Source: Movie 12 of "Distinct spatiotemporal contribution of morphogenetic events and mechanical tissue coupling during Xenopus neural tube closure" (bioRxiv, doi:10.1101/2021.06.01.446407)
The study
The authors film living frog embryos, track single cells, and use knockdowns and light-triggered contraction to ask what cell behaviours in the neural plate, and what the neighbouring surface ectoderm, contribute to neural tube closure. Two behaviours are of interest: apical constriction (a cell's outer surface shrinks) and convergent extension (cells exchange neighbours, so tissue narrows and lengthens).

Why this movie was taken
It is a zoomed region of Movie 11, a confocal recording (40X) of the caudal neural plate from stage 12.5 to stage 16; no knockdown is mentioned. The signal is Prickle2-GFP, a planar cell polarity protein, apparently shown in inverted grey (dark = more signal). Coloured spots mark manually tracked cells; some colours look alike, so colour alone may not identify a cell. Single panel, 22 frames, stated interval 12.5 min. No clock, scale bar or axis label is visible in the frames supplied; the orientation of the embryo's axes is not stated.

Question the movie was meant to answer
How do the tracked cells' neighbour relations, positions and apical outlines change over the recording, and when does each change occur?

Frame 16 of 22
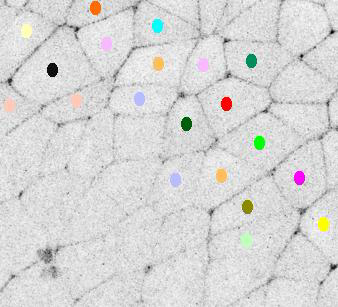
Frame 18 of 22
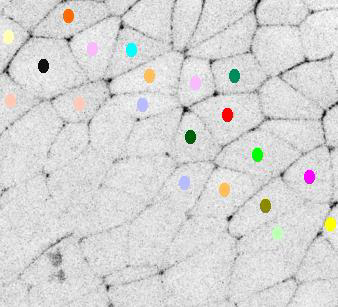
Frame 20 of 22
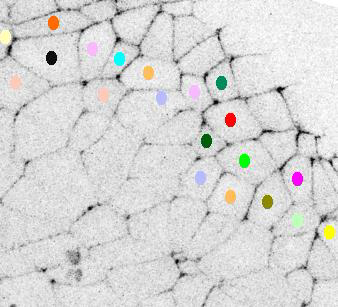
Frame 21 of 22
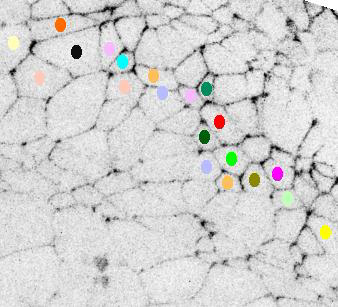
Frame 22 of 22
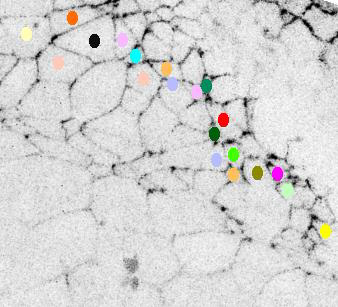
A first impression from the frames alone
Both ends of the group stretch along the late groove margin while its centre contracts. The notes describe late shrinkage along both axes. Estimated from marker positions, the cream–black and magenta–yellow separations each grow by roughly 40–50% between frames 18 and 22, while black–upper light pink and black–magenta shorten. In established tissue mechanics, a contracting domain in a continuous sheet can stretch less contractile neighbours in series with it. Inference: the constricting centre pulls on its flanks, or the ends are still extending by intercalation. Either way, strain is patterned along the margin and is not uniform shrinkage. Cream and yellow lie near the field edge, so their tracks are less secure.

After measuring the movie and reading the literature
End stretching is mostly a cropped-marker artefact
The two ends of a tracked group of frog neural plate cells seem to stretch as the tube closes, but most of that comes from dots on two cells cut off by the picture edge; in the wider recording the end cells lose area overall and the real separation is smaller and mostly earlier.

Tests that could not be run come first: there is no height data to correct sheet tilt, no force measurement, and no second embryo at this resolution. So the cause of any real end separation stays open.

As the caudal neural plate folds, its cells shrink their outer faces. The first reader saw the dots at both ends of the tracked group move apart while the middle contracts, and proposed that the middle pulls on its flanks. The dots do move apart: cream-black by 48% and magenta-yellow by 45% between frames 18 and 22. But in both pairs the outer cell, cream or yellow, is cut off by the picture edge in frames 18-20. A dot on the visible sliver lies too close to its inner neighbour, so the starting distances are too short.

Movie 11 is the same recording uncropped, and all 22 frames register to it. Measured between whole cells, cream-black goes 57, 63, 71, 68, 64 pixels and magenta-yellow at least 67, then 81, 87, 81, 82. The net gain is 11% on one side (18% with raw outlines) and at most 22-26% on the other. It comes before frame 20, and spacing then falls by 10% and 6%, while the dots still gain. All 4 end cells lose projected area overall. The centre does contract more than the ends, so shrinkage is uneven; that part of the observation stands.

What remains is a rise of 24%, and at most 30%, up to frame 20. It fits loss of shared contacts: cream-black shrinks to a node and magenta-yellow is replaced by a contact between pale green and an unmarked cell. This is inference; tilt or some stretch along one axis is not excluded.

A side result concerns timing. Of 3 shrinking contacts examined, 2 complete an exchange after the authors' 180 min start of constriction. The paper says exchanges cease before area reduction begins. However, only 3 of the 8 cells involved clearly shrink at that time, so I do not claim that constricting cells in general exchange neighbours.

The paper plots only whole-group length for this recording (Fig. 4G); Supplementary Figs 1 and 2 show other embryos. The nearest paper opened, the published version (PMC9340557), plots exchange counts over time, a graph I could not view, so the overlap may already be shown there.

Verdict: the dot measurement is real, the large stretch is mainly a cropping artefact, and the pulling mechanism is unsupported. The next step is to count every contact loss and gain in Movie 11 against each cell's own area.

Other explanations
1. A contracting centre passively stretches its flanks: about 0.15 for the residual. For: the centre contracts more, and a rise of up to 24-30% precedes frame 20. Against: 4 of 4 end cells lose area net, and end spacing falls in the strongest constriction phase. Area loss does not exclude stretch along one axis. No force data.
2. Ends extend by intercalation or contact loss: about 0.5 for the residual. For: magenta-yellow exchange and cream-black collapse. Against: cream-black does not resolve into a new contact; only 1 of 2 end pairs completes an exchange.
3. Tilt and bending change projected distance and area: about 0.3 for the residual; untestable without z. Tilt alone should not create a new contact.
4. Dots drifted to wrong cells: about 0.05. Registered dots stay inside, or on the near edge of, the same cells.

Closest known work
PMC9340557 (opened), nearest: published version of this study. Same recording by its legend; reports exchanges ceasing at AC onset and plots T1-T3 counts. Left as possibly new: two exchanges that complete after the marked onset, unless its graph already shows them.
PMC10733383 (opened by keyword): Xenopus neural plate folding; constricting cells can elongate or expand neighbours and so reduce AP shrinkage. Nearest to the first reader's mechanism; here the end cells lose area.
PMC9010020 (opened by keyword): Xenopus neural tube closure; counts T1s and discusses constriction with junction shrinking in the posterior plate; no timing of single T1s against constriction in the passages read.
PMC9987952 (opened): review; no apparent temporal overlap of CE and AC in Xenopus.
PMC6115189 and PMC4365487: search openings only.

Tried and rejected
Template matching without rotation failed for most frames after frame 1; fixed by adding rotation. Plain watershed leaked or fragmented; replaced by hand outlines snapped to membranes. Automatic contact lengths leak at idx 430-440 and from 465 for (a), from 480 for (b); not used. Automatic radial outlines matched a check within about 3% for black and for magenta at idx 400-450, but failed for tan at idx 425, olive in early frames, and probably pale green and light pink; magenta at idx 475 was 1554 against 1114. Repeated frames: none in Movie 11 (minimum difference 12.5 grey levels).

